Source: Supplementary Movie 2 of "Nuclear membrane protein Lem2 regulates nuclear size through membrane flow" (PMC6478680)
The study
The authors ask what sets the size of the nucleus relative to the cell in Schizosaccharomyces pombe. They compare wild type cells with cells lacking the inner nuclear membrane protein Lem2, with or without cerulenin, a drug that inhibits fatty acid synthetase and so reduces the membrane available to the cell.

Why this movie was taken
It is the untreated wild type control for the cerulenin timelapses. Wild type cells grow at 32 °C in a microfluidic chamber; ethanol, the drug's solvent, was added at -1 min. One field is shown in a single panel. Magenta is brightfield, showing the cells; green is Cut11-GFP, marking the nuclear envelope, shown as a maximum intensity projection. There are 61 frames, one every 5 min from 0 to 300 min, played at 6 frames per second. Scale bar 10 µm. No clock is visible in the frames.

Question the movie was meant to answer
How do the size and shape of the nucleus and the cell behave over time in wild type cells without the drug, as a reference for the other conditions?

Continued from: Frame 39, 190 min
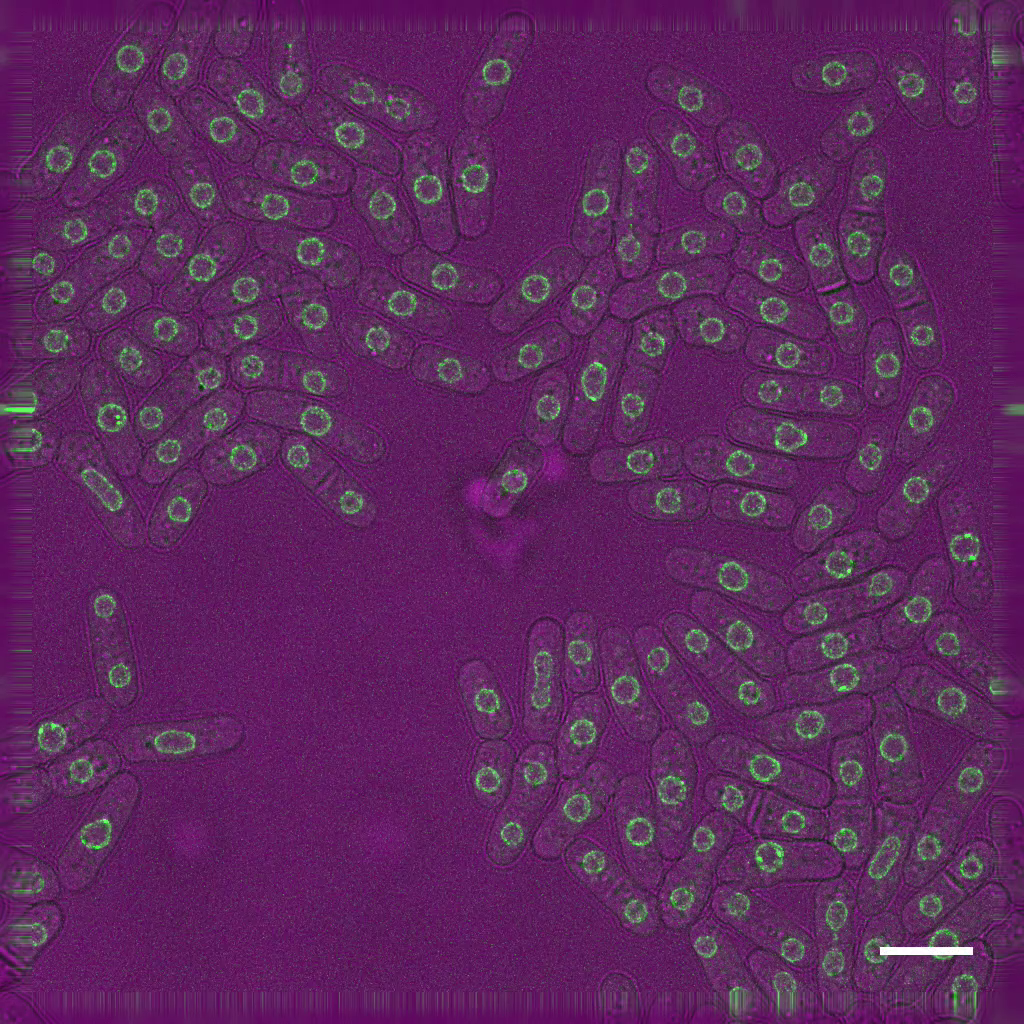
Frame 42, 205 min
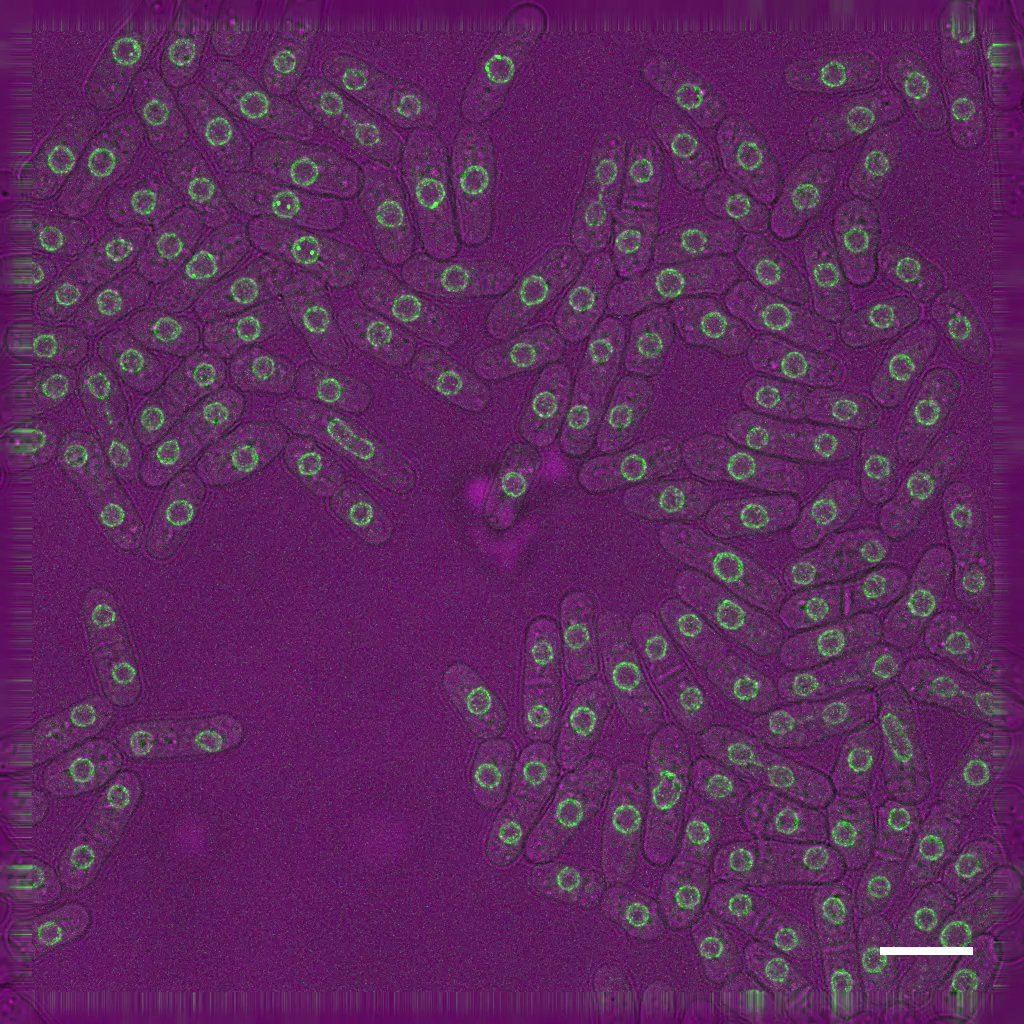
Mitosis is sweeping through the lower right cluster, and brief distortion of the envelope now looks like an occasional, temporary part of entering it; most nuclei enter with smooth outlines. The nucleus that bulged at 190 min has become two round daughters, supporting the reading that mitosis was beginning there. Another spotted nucleus in the cluster is bulged at 205 min, with bright Cut11 at its protrusion, so a spindle pole may be pushing a yielding envelope outward before full elongation. Local growth of the envelope ahead of the spindle could also contribute.

Otherwise the sequence repeats. One nucleus with bright foci at 190 min is a capsule at 195 and two daughters at 200, with Cut11 remnants between them that are gone by 205. A nearby cell runs about 10 min behind and is now bridged, while its neighbour is a capsule. Two cells in the upper left group now show paired foci and will probably follow.

Several septated pairs have separated, each new cell keeping one round nucleus, so the mitotic distortions do not appear to persist.

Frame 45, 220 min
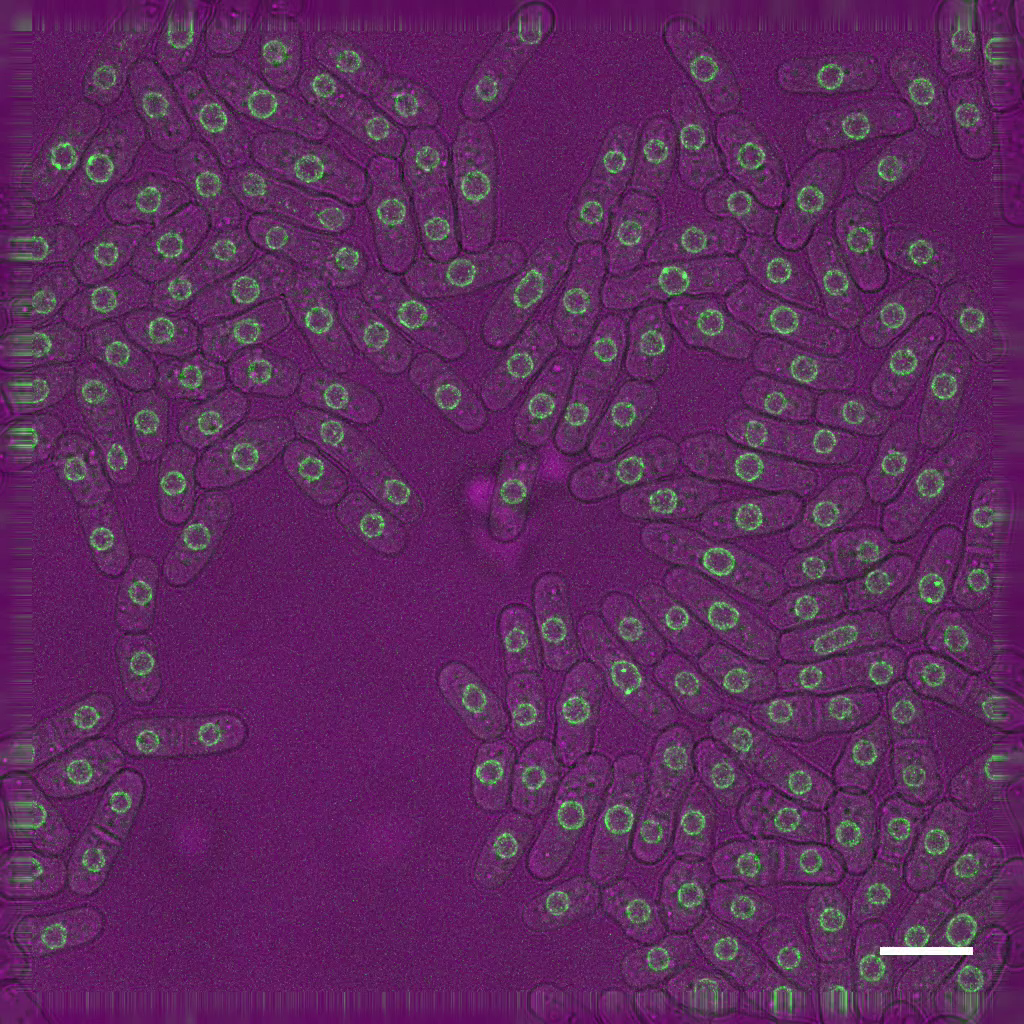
Mitosis corrects the bulges rather than passing them on. The bulged nucleus in the lower right cluster had become two daughters joined by Cut11 beads by 210 min, and both are round now. A neighbour shows the sequence from its start: round at 205 min, a bright focus with a slight protrusion at 210, two foci at 215 and a smooth capsule now. This supports transient spindle pole forces on a yielding envelope, with the shape evening out as the spindle elongates.

The two upper left cells with paired foci also divided as predicted, 5 min apart: one is a short capsule at 210 min and bridged by 215, the other a capsule at 215, and each holds two nuclei now. The cluster's earlier capsule drew out a long beaded tether at 210 min; its daughters have since moved slightly closer, and a septum now lies between them. That 10 min delay is the same as in earlier cells of this field, so septum formation seems to follow nuclear division on a regular schedule.

Several older septated pairs have separated, each half keeping one small, round nucleus. New foci and an oval nucleus mark the next divisions, so nuclear shape still recovers every cycle without drug.

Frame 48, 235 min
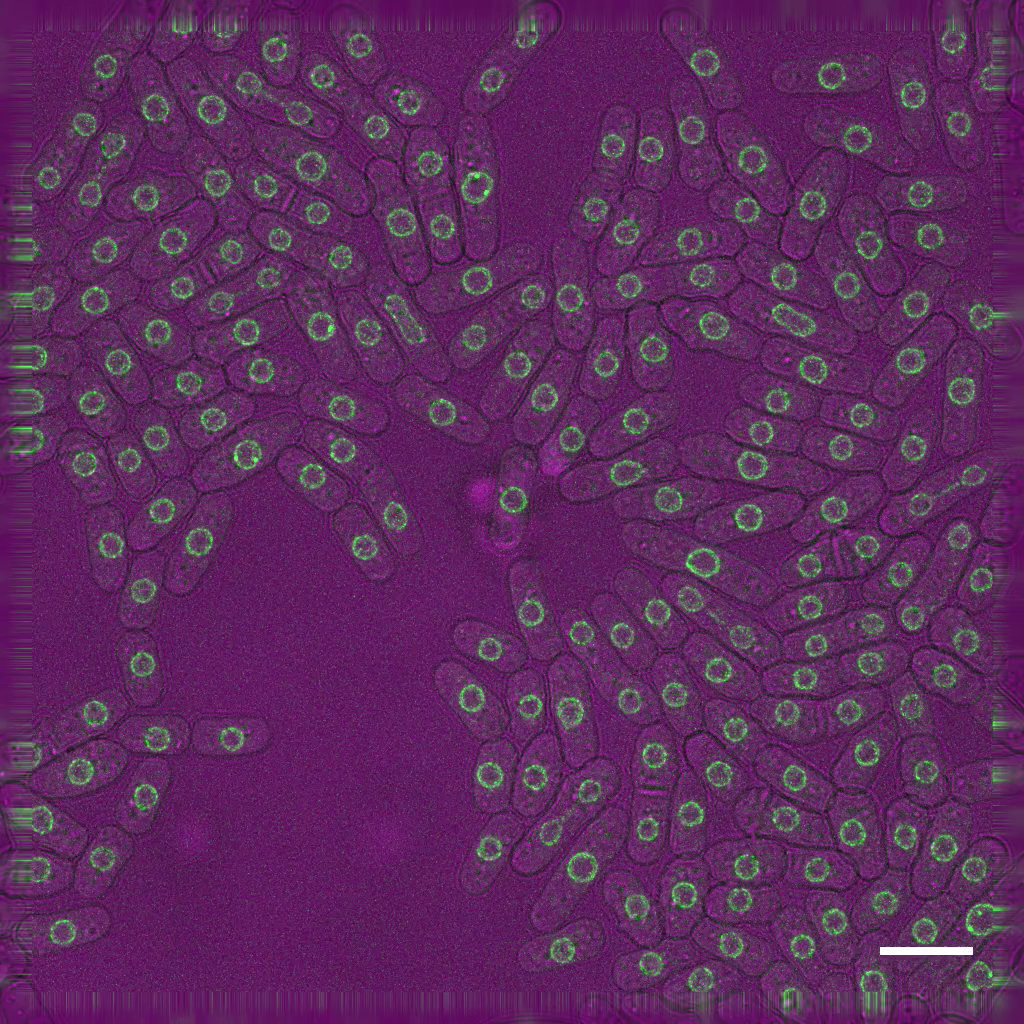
Mitotic entry again bends some nuclei, and all those that can be followed recover within one division. In the lower right cluster, the oval nucleus gains two bright foci at 225 min, is dented and lobed at 230, and by 235 has become two daughters joined by Cut11 beads. A large round nucleus nearby keeps almost the same schedule. A tilted spindle pushing off-axis could fold the envelope this way. The folding might also mean that surface area is briefly in excess, which would argue against membrane shortage, though neither spindle nor membrane supply is visible here.

Not every nucleus deforms. One with bright foci at 220 min becomes a smooth capsule, then a long dumbbell, and is now two daughters. Another oval nucleus in a long cell has not divided, so ovalness alone predicts mitosis less well than foci do.

Several septated pairs have separated, each half keeping one small, round nucleus.

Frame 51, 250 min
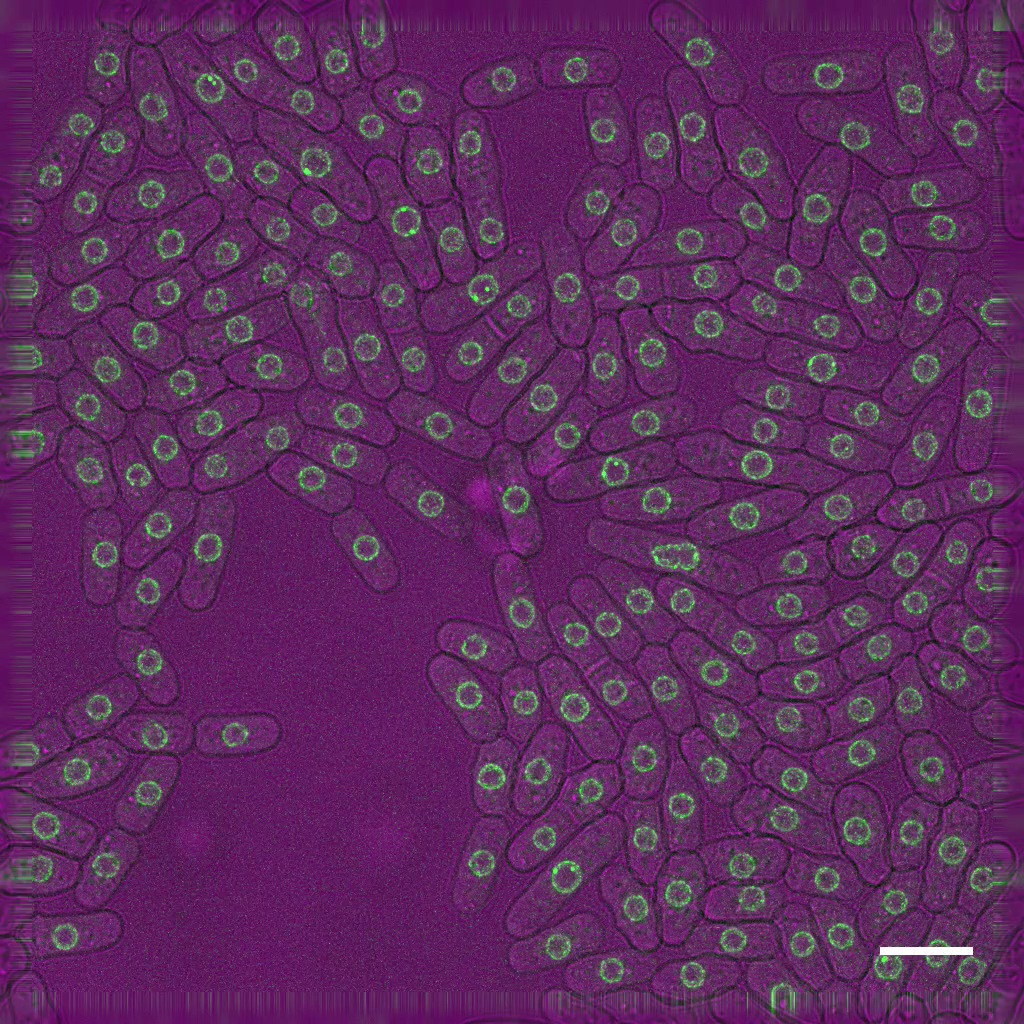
Mitosis continues on its usual schedule, and the oval nucleus that had not divided by 235 min now enters it. In that long cell, above the lower right cluster, Cut11 brightens locally by 240 min, the envelope bulges beside bright foci at 245, and the nucleus is now broad, waisted and stretched along the cell. Its slight oval shape was not a timely sign: the nucleus was already about 1.2 times longer than wide from 205 min, and at times before that, whereas the foci came only 10 min before this stretch. The bulge probably reflects an off-axis spindle swinging into line, although no spindle is labelled; whether this nucleus recovers is not yet shown.

In the upper left group, a nucleus with bright foci at 235 min is a smooth capsule at 240 and two well-spaced daughters at 245. A neighbour is a capsule at 245 and two daughters now.

One cell with a long beaded bridge at 235 min now has a septum between its nuclei. Several older septated pairs have separated, each half keeping one round nucleus. Fresh foci mark at least four more cells.

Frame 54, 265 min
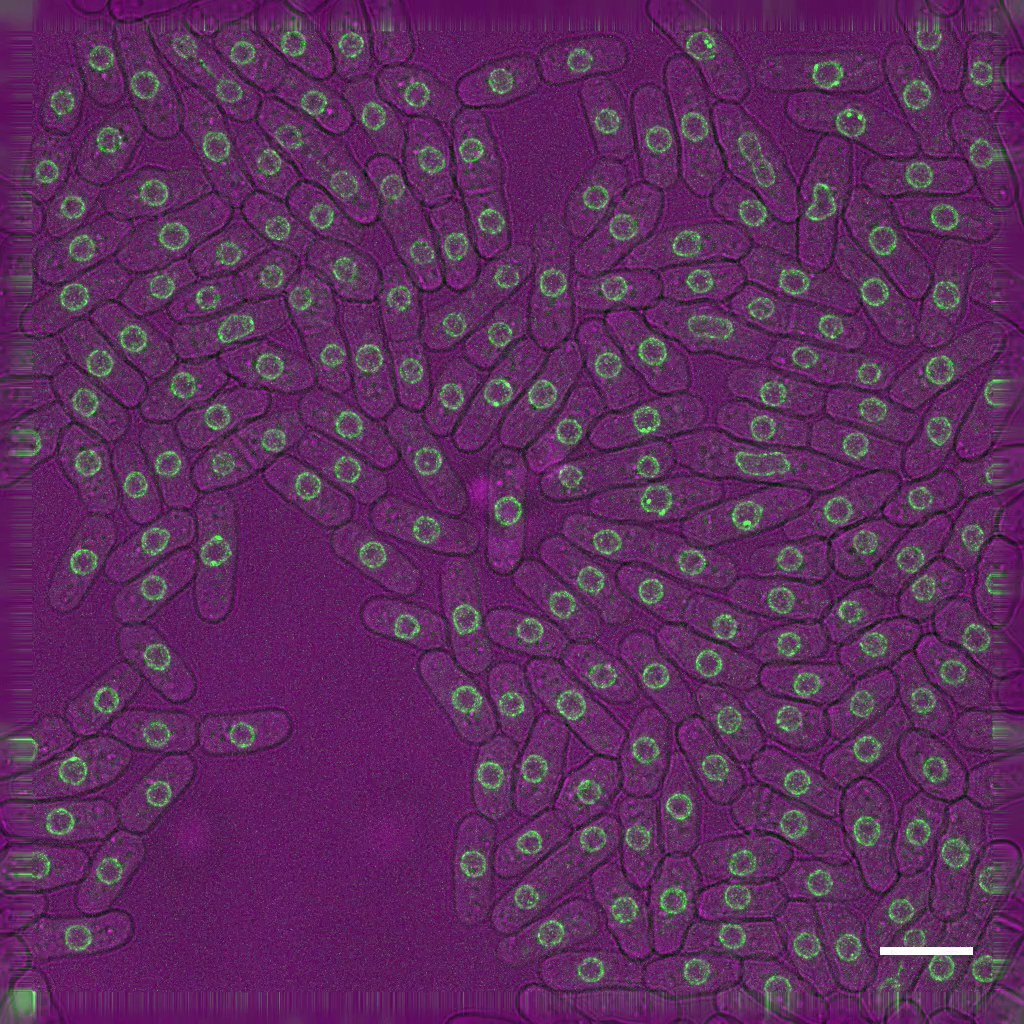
Mitosis again restores round nuclei after a distortion. The broad, waisted nucleus in the long cell above the lower right cluster becomes two daughters on a long beaded tether by 255 min. The tether is gone by 260, and both daughters are similar in size and round now, so the bulge was temporary.

Two large nuclei just above it show that the approach to division takes longer than the stretch. Each is round at 250 min, has bright Cut11 by 255 and paired foci by 260, and is a capsule now. Cut11 probably anchors the poles while a short spindle assembles, before anaphase elongation stretches the envelope. The spotted cell nearby went from capsule to two nuclei between 255 and 260 min.

In the upper right group, one nucleus is a waisted dumbbell while its neighbour, round at 250, is now sharply bent and lobed. An off-axis spindle could cause this, but its recovery is not yet shown. Several septated pairs have separated.

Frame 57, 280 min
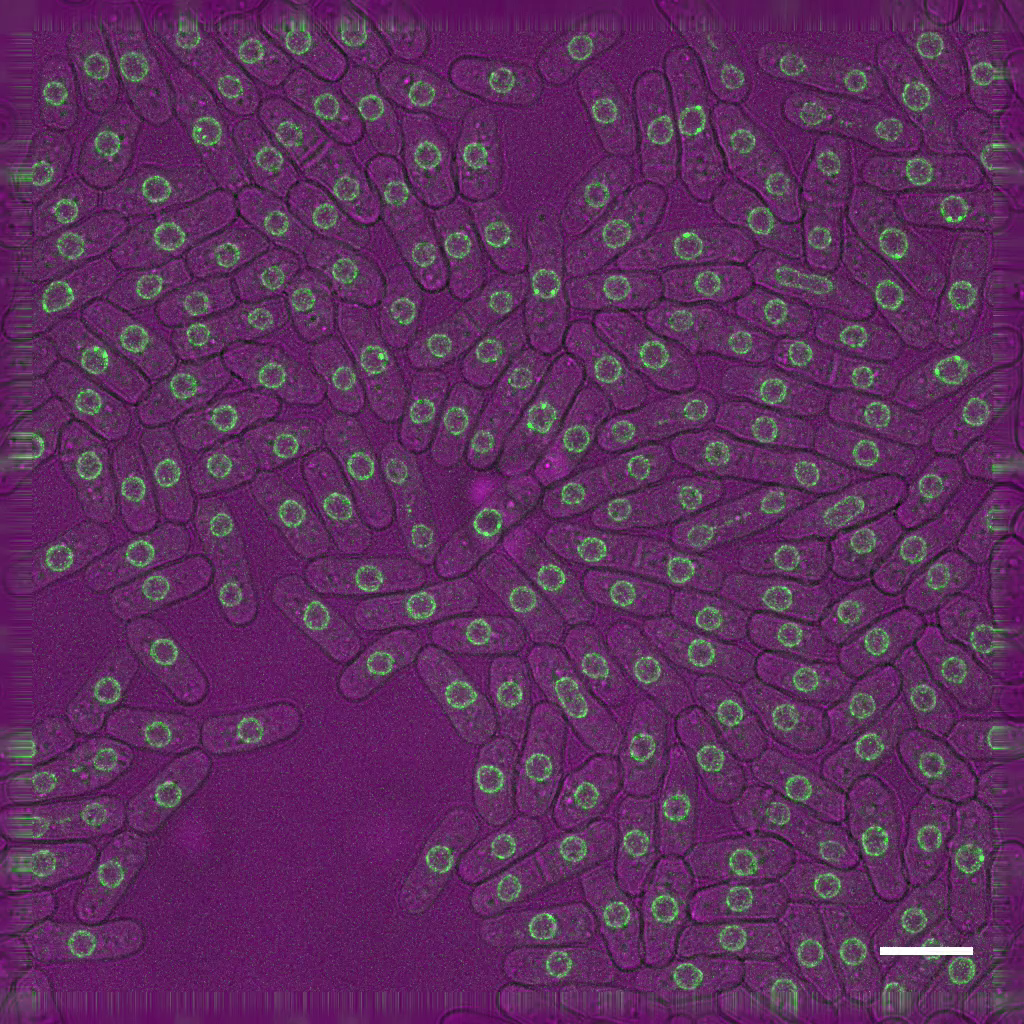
Mitosis straightens even the most distorted nucleus and leaves no lasting change of shape. In the upper right group, the sharply bent, lobed nucleus at 265 min is two daughters on a beaded bridge aligned with its cell by 270, and both are now round and similar in size. This fits a spindle swinging into line and smoothing the envelope as it elongates, although the spindle itself is unlabelled.

Cells vary more in when anaphase begins than in how fast it runs. Two neighbouring nuclei near the field's centre both carry foci at 265 min. One is already two closely spaced daughters at 270, while the other still has foci, becomes a capsule at 275 and is two daughters on a beaded bridge now. Another nearby nucleus goes from round to bridged daughters within 15 min.

The long-bridged upper left cell at 265 min now has a septum, so wall building again follows nuclear division. Fresh foci and capsules show that division continues without drug.

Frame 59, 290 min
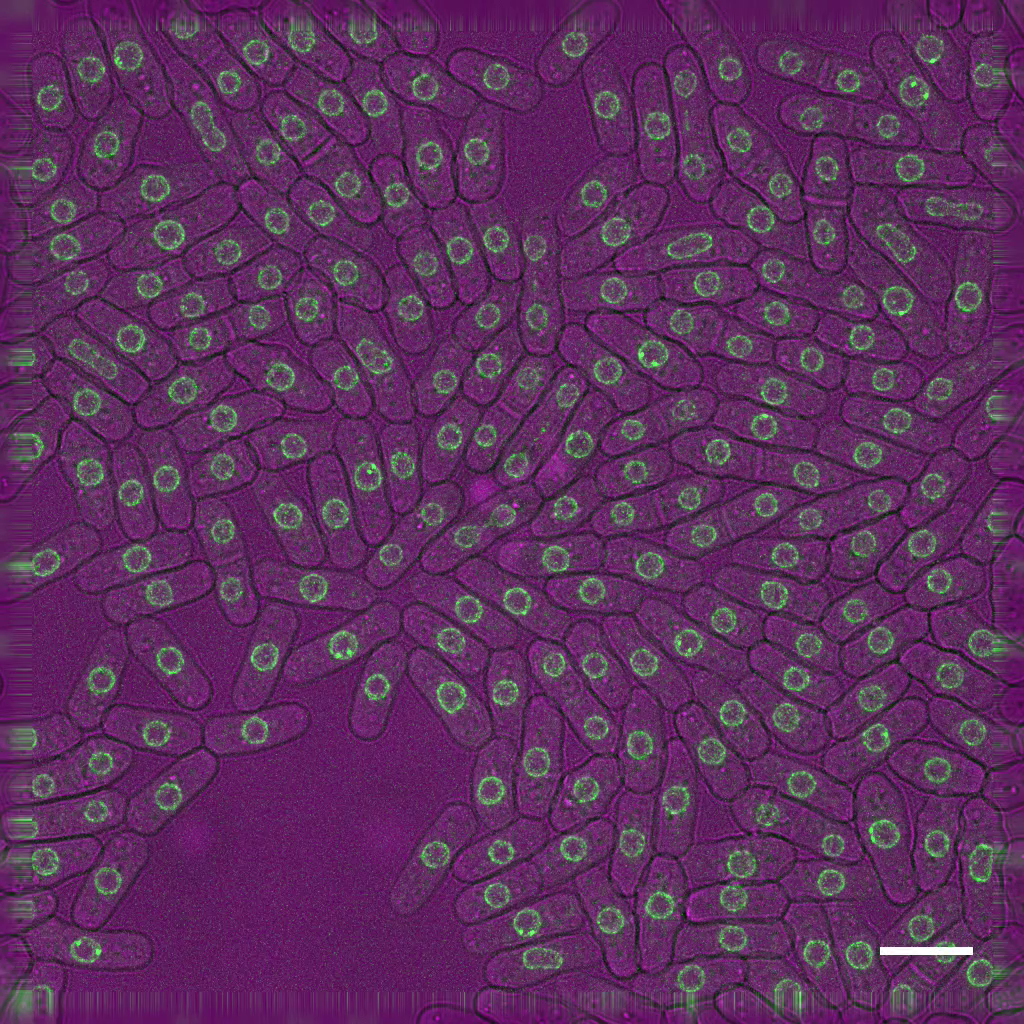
Mitosis comes in another burst, and anaphase keeps its pace. Near the field's centre, a nucleus with foci at 280 min is a capsule at 285 and two well-spaced daughters now. Two cells farther up keep the same schedule, one still with a thread between its daughters. Another central nucleus, round with bright foci until 285 min, is already two closely spaced daughters, so the sphere can be partitioned within one 5 min frame interval.

At least six other nuclei are capsules or dumbbells. Two more are lobed beside bright Cut11, probably from off-axis spindle forces; their recovery is not yet shown.

The central cell bridged at 280 min loses its tether by 285, and its daughters draw from about 8.5 to 7.5 µm apart, again suggesting microtubule repositioning. A faint septum now lies between them, about 10 min after the bridge. The cell to its right, still a capsule at 280, has had two nuclei since 285 and shows no septum yet, as expected if wall building follows nuclear division by a fairly fixed delay. Separating cells swing into free space, while their interphase nuclei stay round.

